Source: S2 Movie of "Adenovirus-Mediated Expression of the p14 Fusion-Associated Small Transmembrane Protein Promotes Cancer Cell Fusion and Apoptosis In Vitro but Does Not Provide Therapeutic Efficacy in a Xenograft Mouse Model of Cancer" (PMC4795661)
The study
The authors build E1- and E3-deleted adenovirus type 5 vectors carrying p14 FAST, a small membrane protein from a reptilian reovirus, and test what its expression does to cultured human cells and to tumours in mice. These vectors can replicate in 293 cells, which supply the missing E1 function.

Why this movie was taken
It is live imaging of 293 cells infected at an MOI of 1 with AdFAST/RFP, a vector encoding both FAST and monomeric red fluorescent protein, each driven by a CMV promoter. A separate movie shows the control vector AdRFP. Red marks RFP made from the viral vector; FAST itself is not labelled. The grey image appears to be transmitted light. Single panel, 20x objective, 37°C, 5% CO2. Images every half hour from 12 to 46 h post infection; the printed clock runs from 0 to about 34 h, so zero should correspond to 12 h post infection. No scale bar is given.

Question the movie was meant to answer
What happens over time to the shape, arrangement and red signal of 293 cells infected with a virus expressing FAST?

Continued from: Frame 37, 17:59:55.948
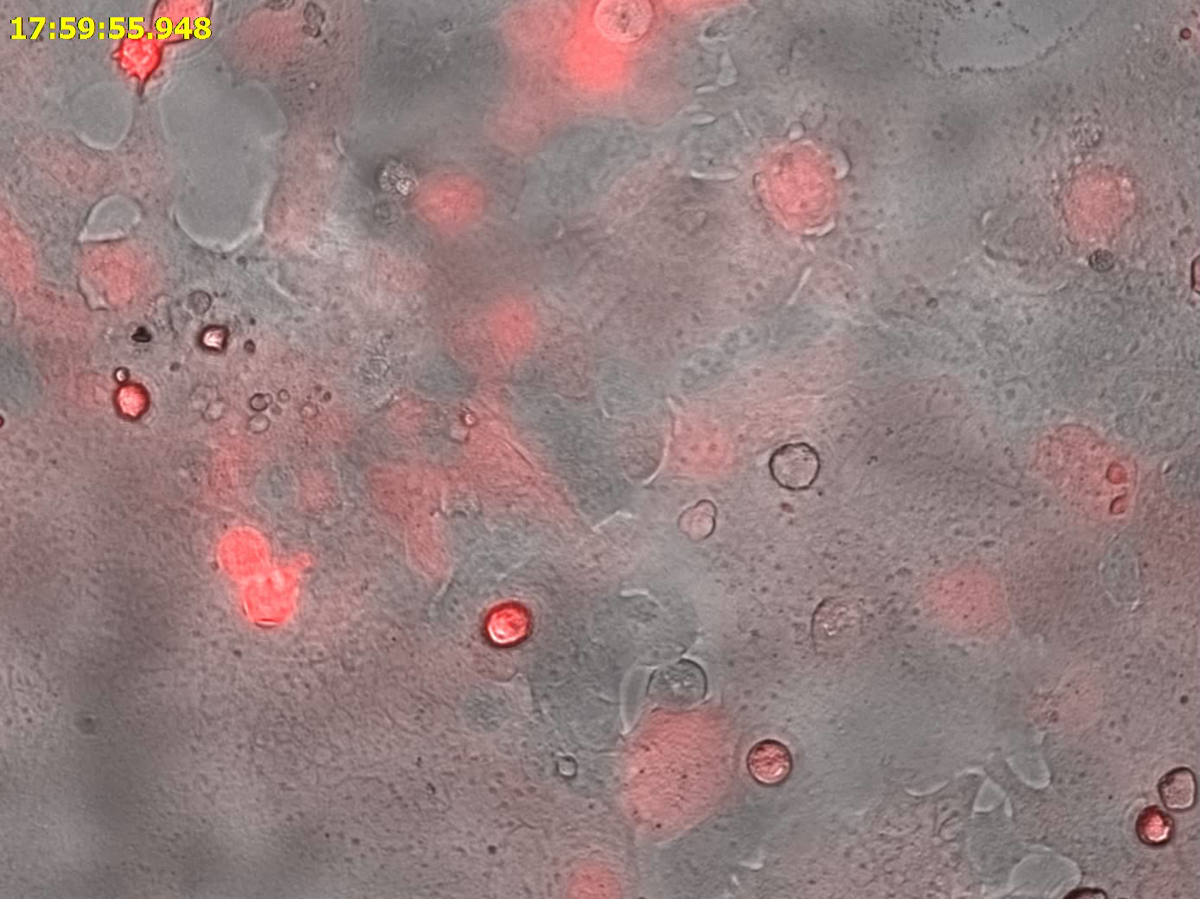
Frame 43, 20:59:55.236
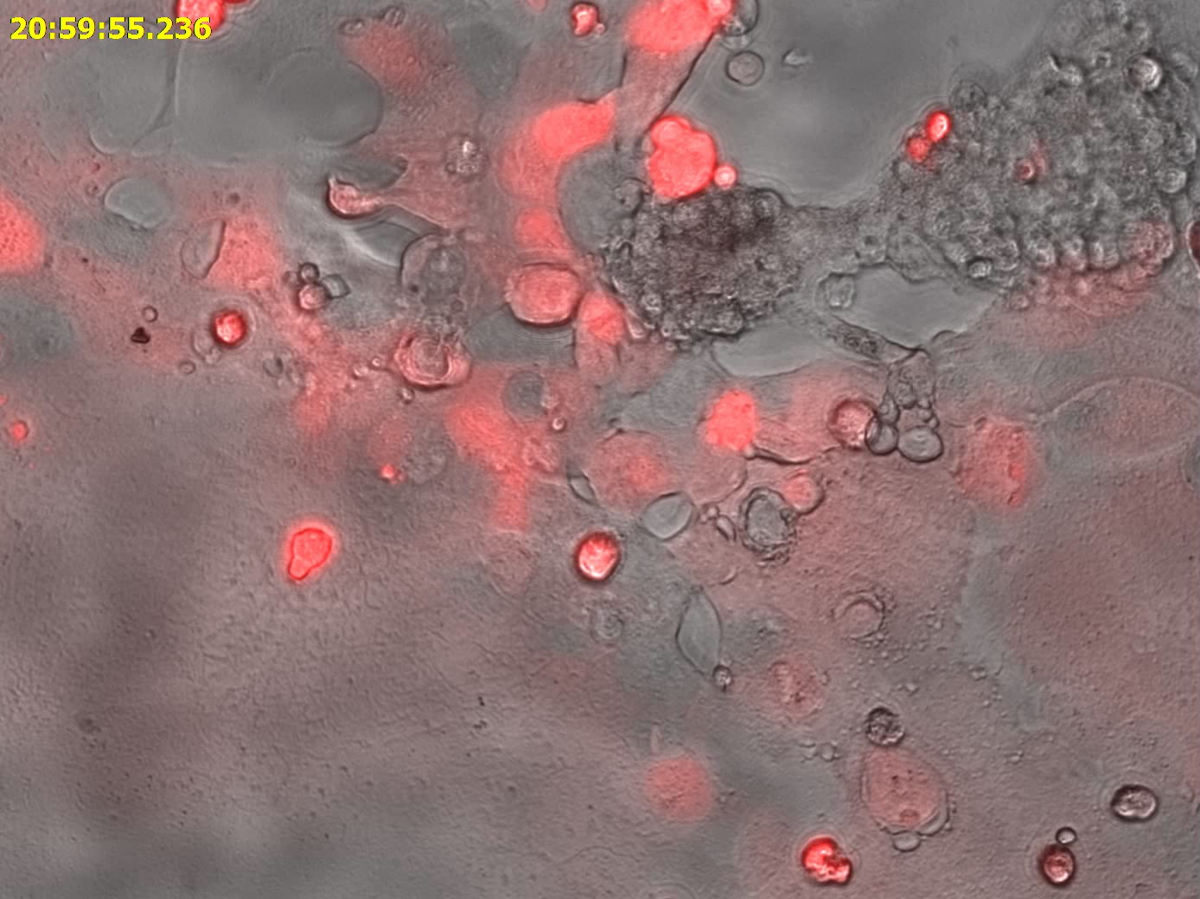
The first large part of the 293 layer now collapses, probably a syncytium failing as a unit. At 18.5 h the upper-right layer loses its sharp granular texture and small vesicles line its margins, as if it were lifting. From then a broad, smooth, faintly RFP-positive expanse at upper centre has a definite edge, and by 20 h it is pulling away from its neighbours. The final step is quick: a granular mass appears at upper right by 20.5 h, and the central expanse condenses by 21 h, leaving a bridge between them and open space where cells had been. Cortical tension across a shared cytoplasm, once adhesions yield, would produce such coordinated contraction. Detachment and clumping of unfused cells remains possible, since the knobs could be blebs or rounded cells.

Contraction alone should concentrate RFP, yet the central material loses about half its brightness as it condenses, which points to leaking membranes. The upper-right layer was already RFP-poor before it contracted. The bright expresser beside the central mass becomes lobed but retains RFP, so it still seems separate.

At lower left, one of the pair vanishes by 20.5 h just as RFP rises in the layer it had reached; fusion would explain both, though lysis or detachment is possible. Much of the lower layer remains spread.

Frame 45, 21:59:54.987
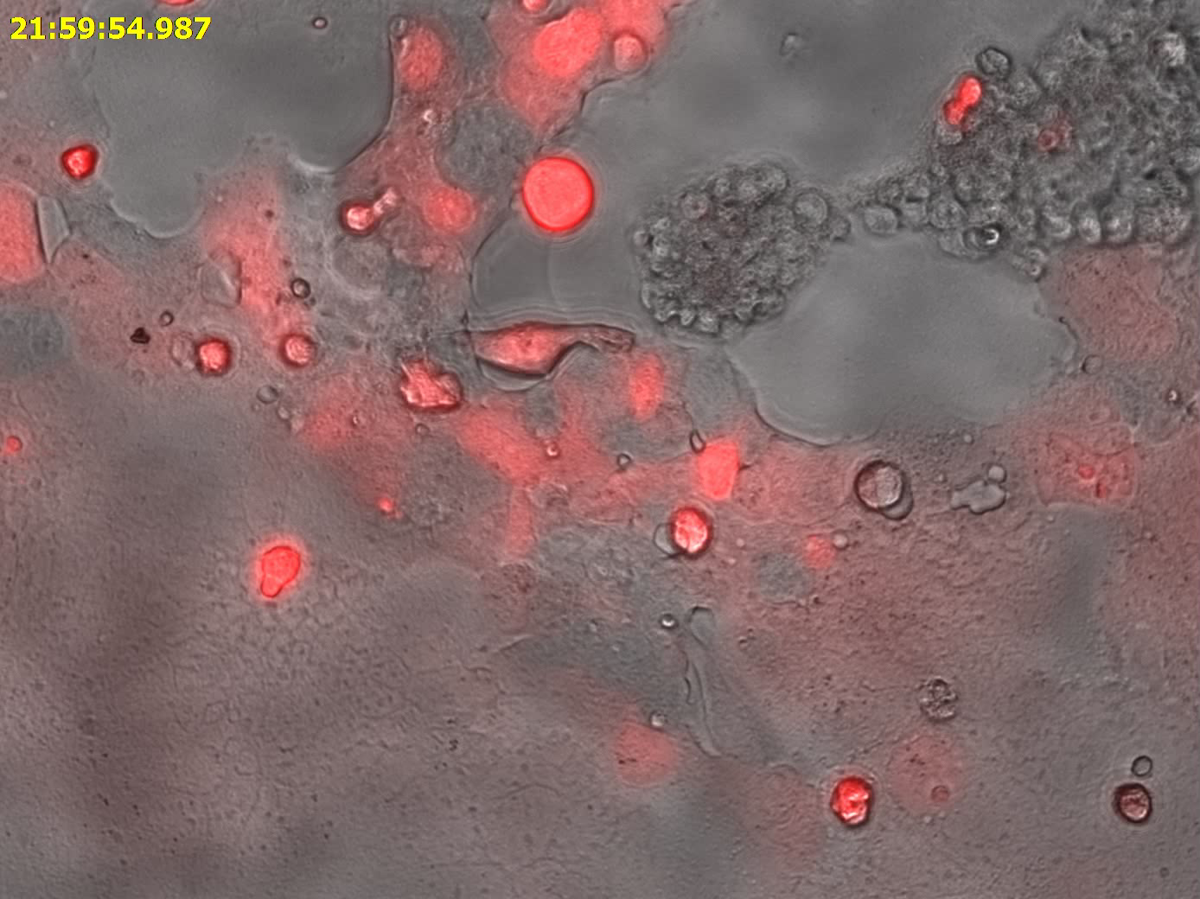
The collapse is now passing from contraction into tearing, as the masses lose their hold on the surrounding 293 layer. Within an hour the central mass pulls free of the cells on its left and becomes a compact, knobbly clump, while its bridge to the upper-right mass thins into a string of granular beads. The gap below widens in both half hours. Its smooth, concave margins suggest a layer under tension, pinned at its remaining adhesions. An RFP-positive cell on the opening edge is drawn from an oval into a spindle, fitting that pull.

The lobed expresser beside the mass smooths into a bright sphere and ends up clear of it, which strengthens the view that it never joined that cytoplasm. Its blebs probably retracted, though swelling before lysis is possible.

The central mass keeps losing RFP after it has become compact, falling by more than half between 21 and 22 h while its transmitted-light density stays about the same. Escape of cytosolic protein through permeabilised membrane fits this better than masking by dense material. At lower right, a rounded RFP-positive body loses its outline and fades into the layer, perhaps by fusing or flattening. The lower layer remains spread.

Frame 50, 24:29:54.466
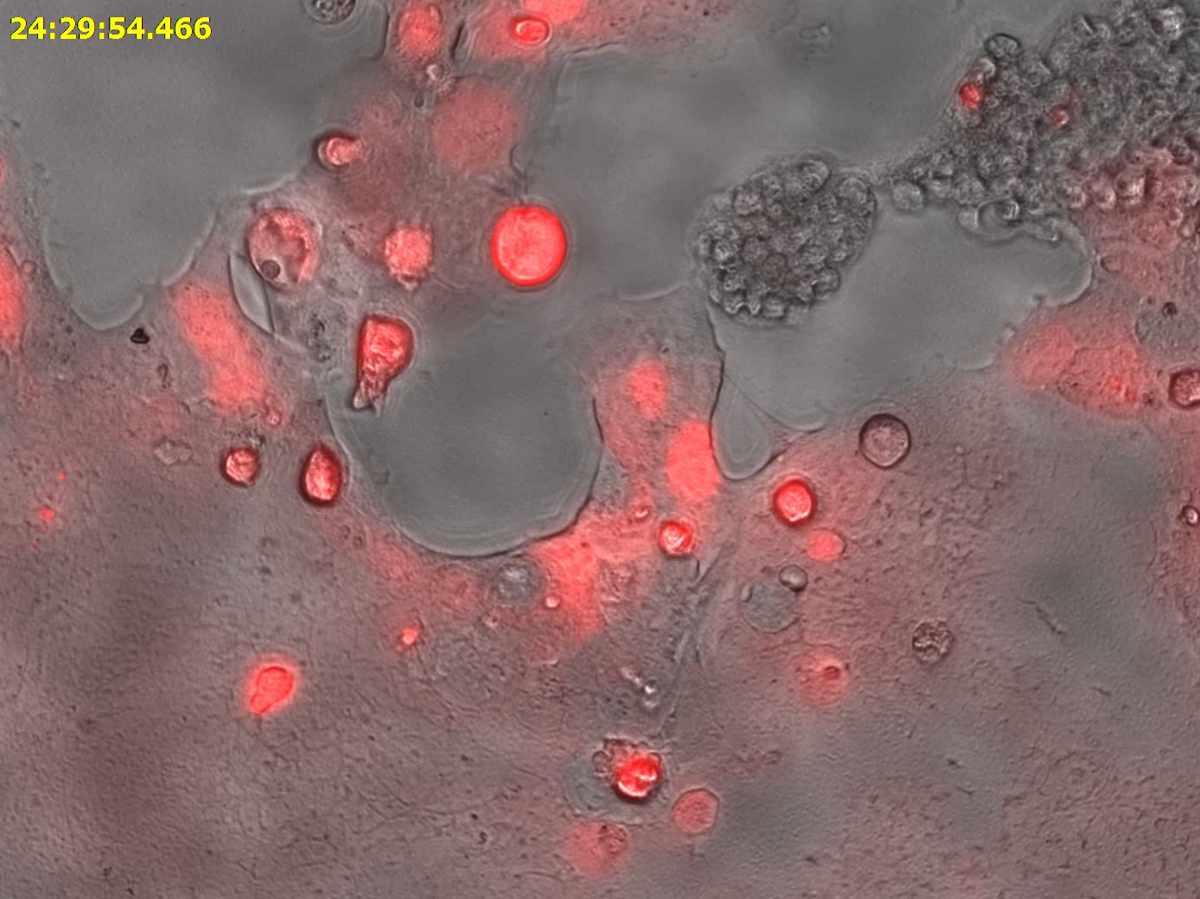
The 293 layer is now tearing open at new sites while the collapsed masses stay fairly stable, so tension probably resides in the still-attached sheet too. The RFP-positive spindle cell bows by 22.5 h and loses its stretched form by 23 h. It keeps a short tail, which touches the angular expresser at 23.5 h; by 24 h they have parted without merging. Behind it, a crescent of open space grows at each step into a large, round hole. As elastic recoil would do, the layer retreats, carrying the lower-left expresser away. A second, lens-shaped tear reaches the older gap by 24.5 h, leaving an RFP-rich tongue between openings, and the upper-left gap also extends.

Along the upper-right mass, RFP-positive material becomes knobbly, probably as more layer is drawn in. Its retained RFP would fit contraction preceding leakage. The bright sphere still holds RFP, so it has not lysed. Lower down, a displaced expresser acquires a rim of blebs or debris. No new fusion is clear.

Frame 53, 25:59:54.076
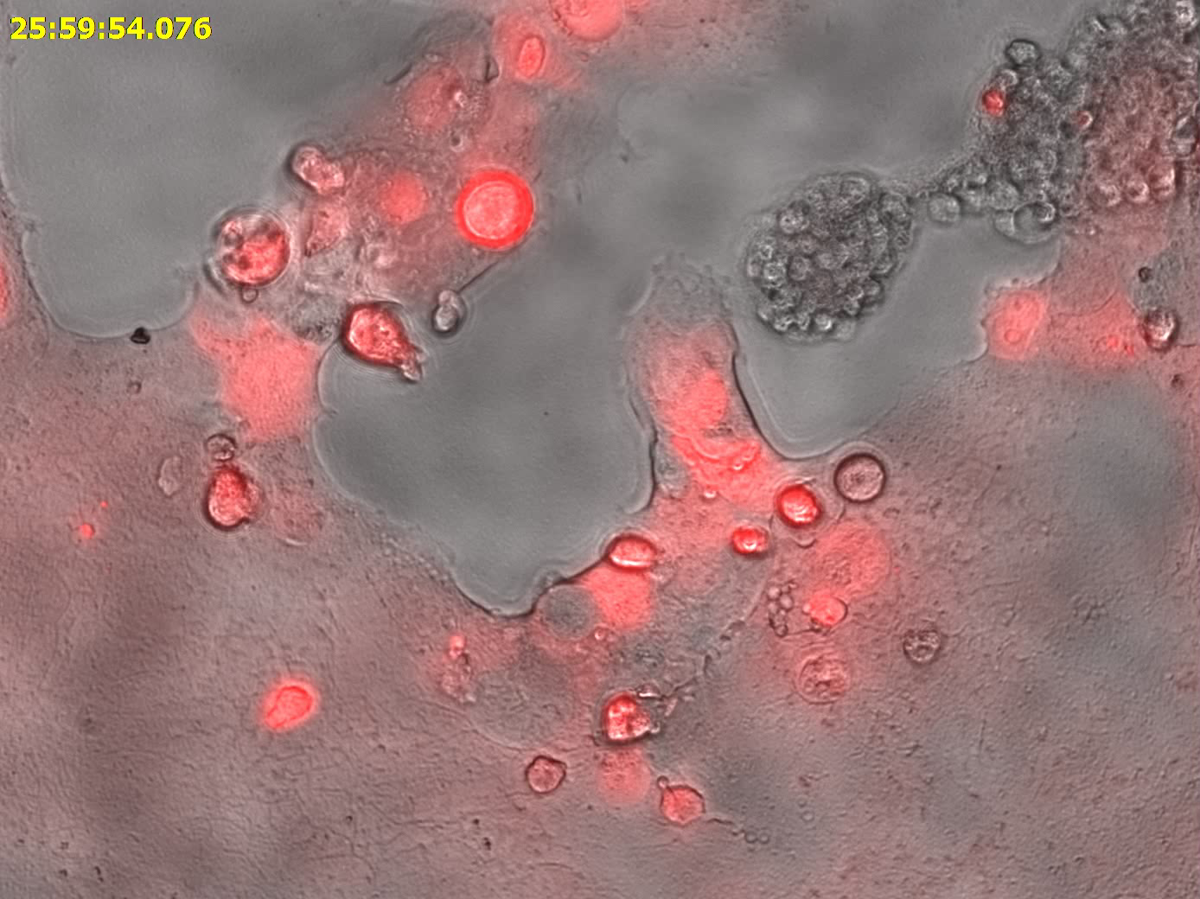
The 293 layer is losing its remaining bridges, and contraction is separating it into islands. The thin material between the island carrying the bright RFP sphere and the RFP-rich tongue has gone by 25.5 h, so the round hole joins the upper gap. The island's edge draws back, leaving a small RFP-dark body on a fine strand, probably a retraction fibre. The tongue narrows and shortens between openings, its tip frayed, as expected when tension outlasts adhesion. The hole's lower margin advances into a point, so the lower layer still resists unevenly.

At lower left, two expressers come together by 25 h and only one larger, irregular body remains by 25.5 h. Fusion could explain this, but stacking or clumping is possible. Below the older gap, an RFP-dark cell breaks into small vesicles, probably apoptotic fragmentation. A diffuse RFP patch appears beside it, from local mixing or folding layer.

RFP is now more evident along the upper-right mass, either within it or in attached layer drawn against it, so it does not show that the mass itself kept its cytosol. The bright sphere still retains RFP.

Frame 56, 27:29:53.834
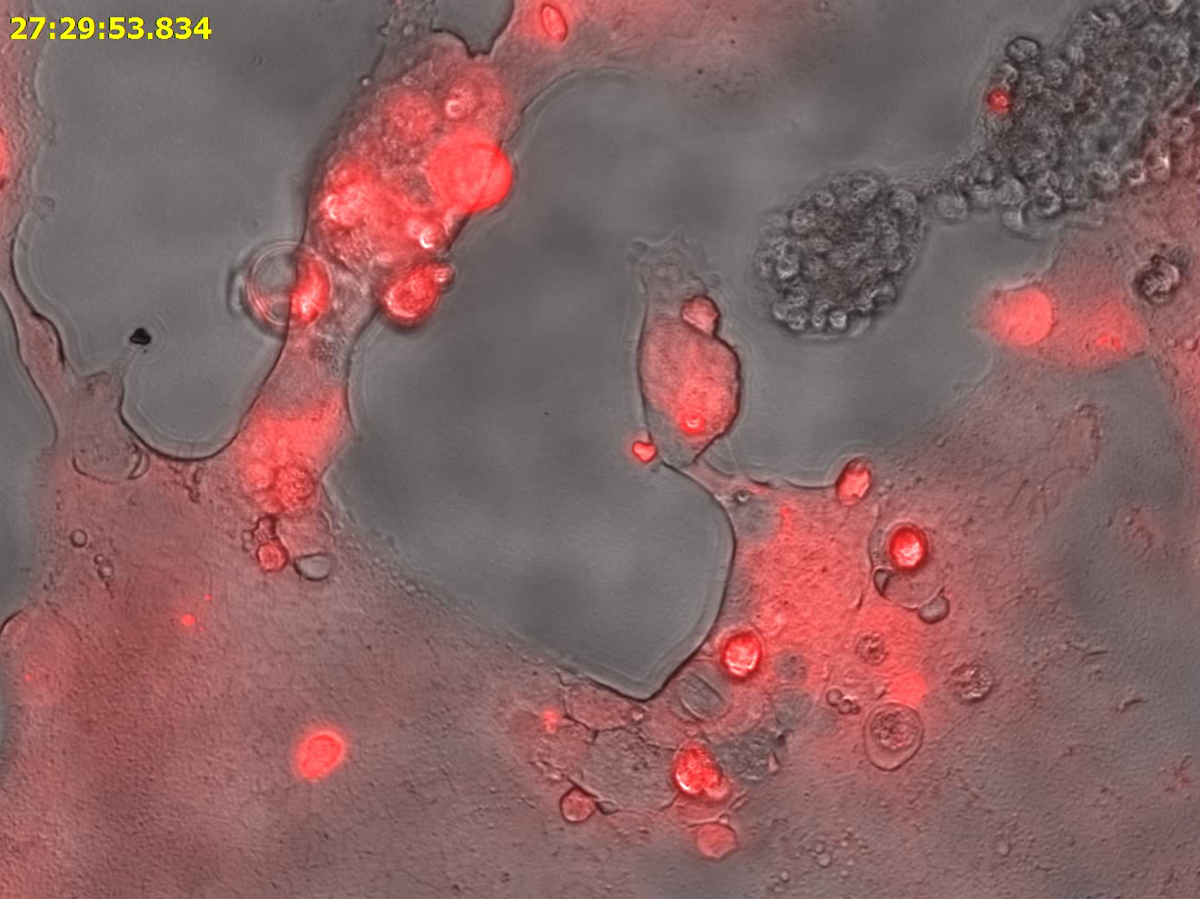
Contraction is now rolling up the upper-left island, and this 293 mass keeps its RFP. The island stays ragged until 27 h, then draws into a thick, lobed body by 27.5 h, while its link to the lower layer narrows into a concave-sided strap under tension. Retained RFP supports contraction preceding leakage. The bright sphere now presses against the mass and its border blurs; overlap could explain this as well as fusion.

The tongue rounds into a lobed, RFP-positive body tethered by a thin strand, and beneath it the hole's margin recoils sharply in the last half hour. Nearby, separate RFP patches become a broader, nearly continuous area, probably by fusion, although bunching of the layer could contribute. Several bright spheres remain distinct within it.

Beside the island, an RFP-positive cell ends up against a clear bubble. Cytosolic RFP should enter an open bleb, so the bubble is probably a sealed fluid compartment. The lower-left expresser is replaced by a small RFP body and vesicles, perhaps by fragmentation.

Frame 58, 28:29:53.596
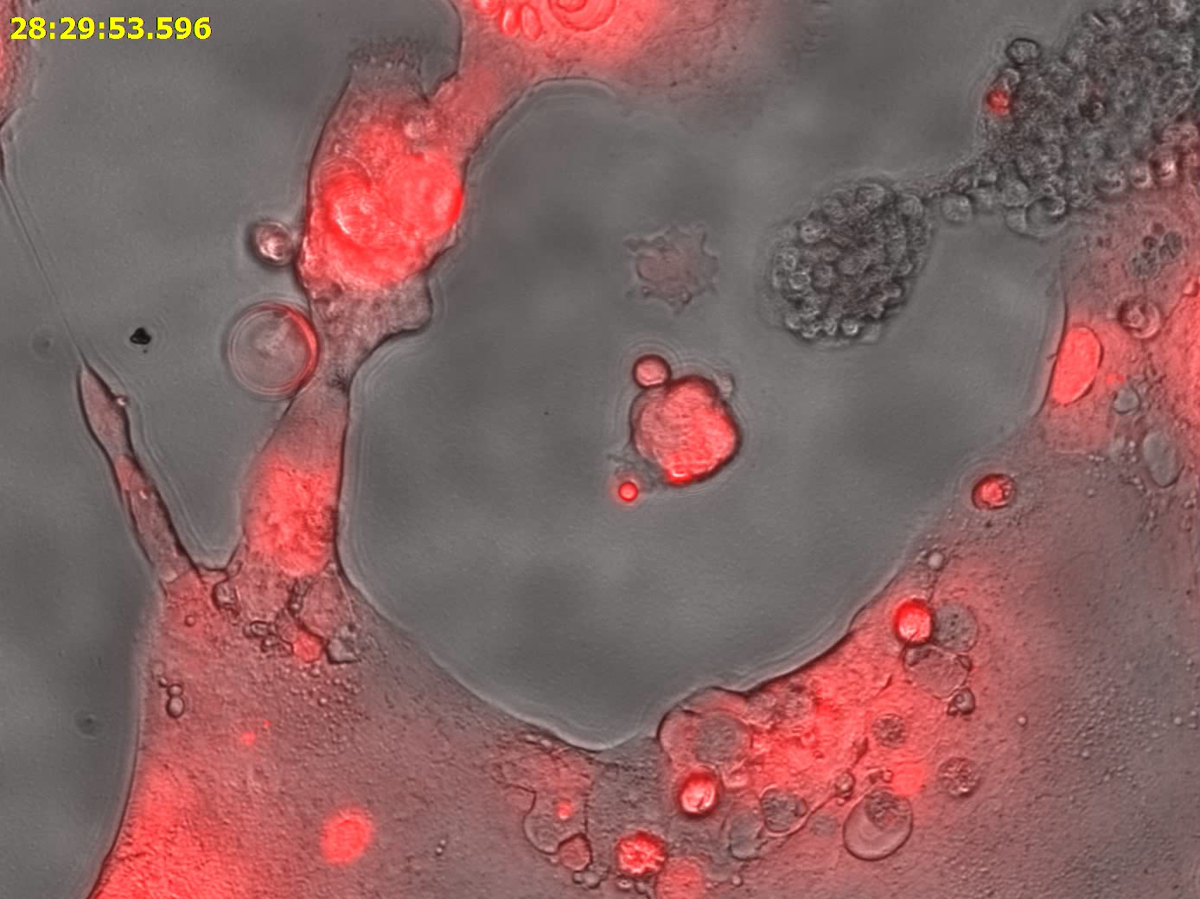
The last RFP-rich bridge across the torn 293 layer now fails, and both freed ends recoil as material under tension should. The tether below the tongue's RFP-rich body parts by 28 h, when the lower layer has already retracted from a pointed margin into a broad arc; further retreat by 28.5 h is smaller. The freed body rounds and brightens, leaving a ragged, faintly RFP-positive remnant behind it, probably a patch whose substrate adhesion outlasted its link to the body.

The upper-left island also compacts while keeping its RFP. The RFP-positive cell at its lower edge is a lobe pressed against it at 28 h and loses its separate outline by 28.5 h, and the bright sphere becomes harder to distinguish, favouring fusion but not excluding overlap. Beside it, RFP thins to a rim around the still RFP-poor bubble, supporting a sealed fluid compartment pressing on cytoplasm.

At left, the connecting band narrows to a spindle on a long thread as the lower layer's left margin retreats. RFP rises there, probably through bunching, though fusion could contribute. The granular masses barely change.

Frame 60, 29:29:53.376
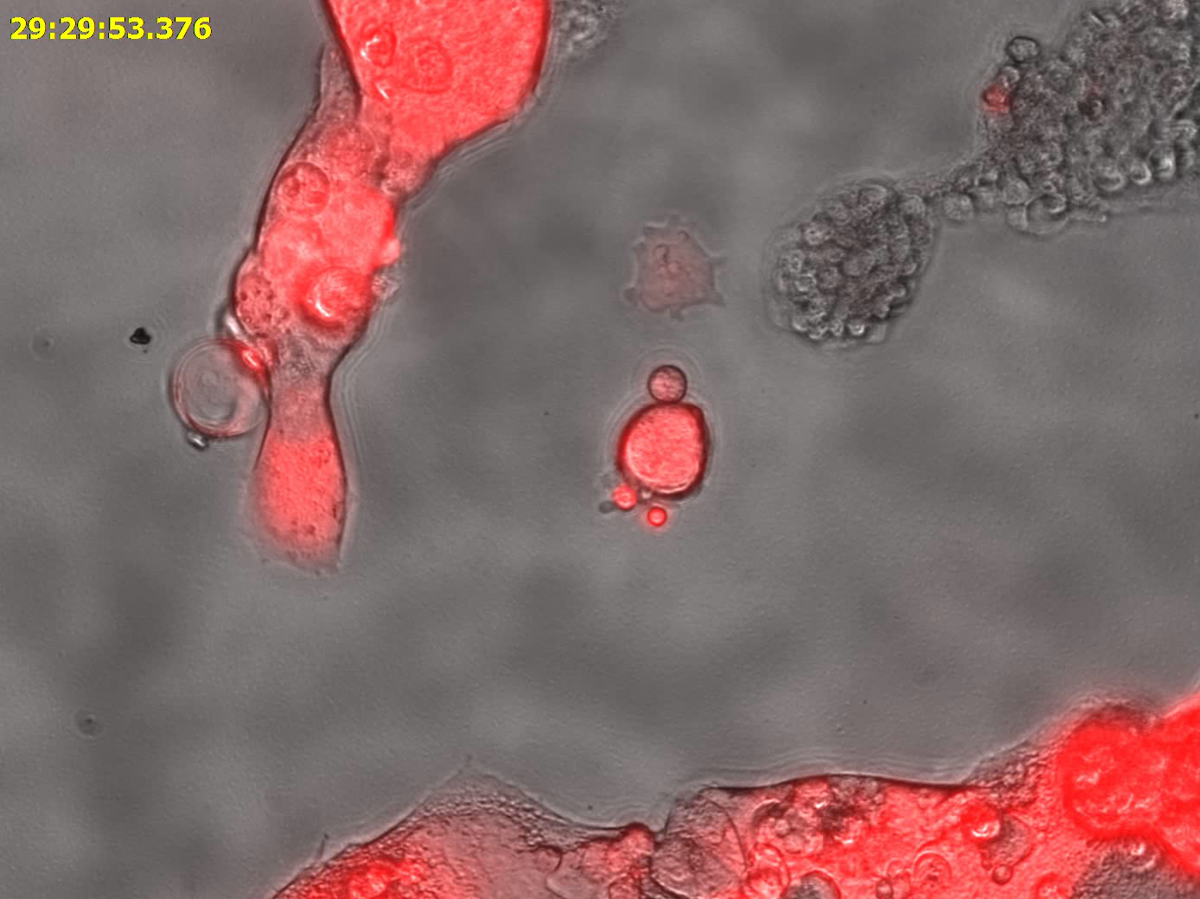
The main 293 layer now fails on both sides, and its recoil shows that the RFP-rich cytoplasm is still contractile. On the left, the strap to the island parts by 29 h, leaving the island a blunt, frayed tail, and the spindle and its thread disappear. On the right, RFP-positive material first gathers into a knobbly mass by 29 h while the torn edge largely holds. Half an hour later it has let go of the granular mass and shrunk into a dense, intensely RFP-positive body low in the field. Tension probably built until the last adhesions gave way. Brightening fits the same RFP packed into thicker material, without major leakage.

The flat RFP-positive area above the island likewise draws into a smooth-edged body. The RFP-poor granular masses stay put, as expected if they are no longer contractile, perhaps dead. Most of the RFP seen along the upper-right mass leaves with the layer, so it belonged to adjoining material rather than to the mass. The freed central body becomes smoother and rounder, still retaining RFP.

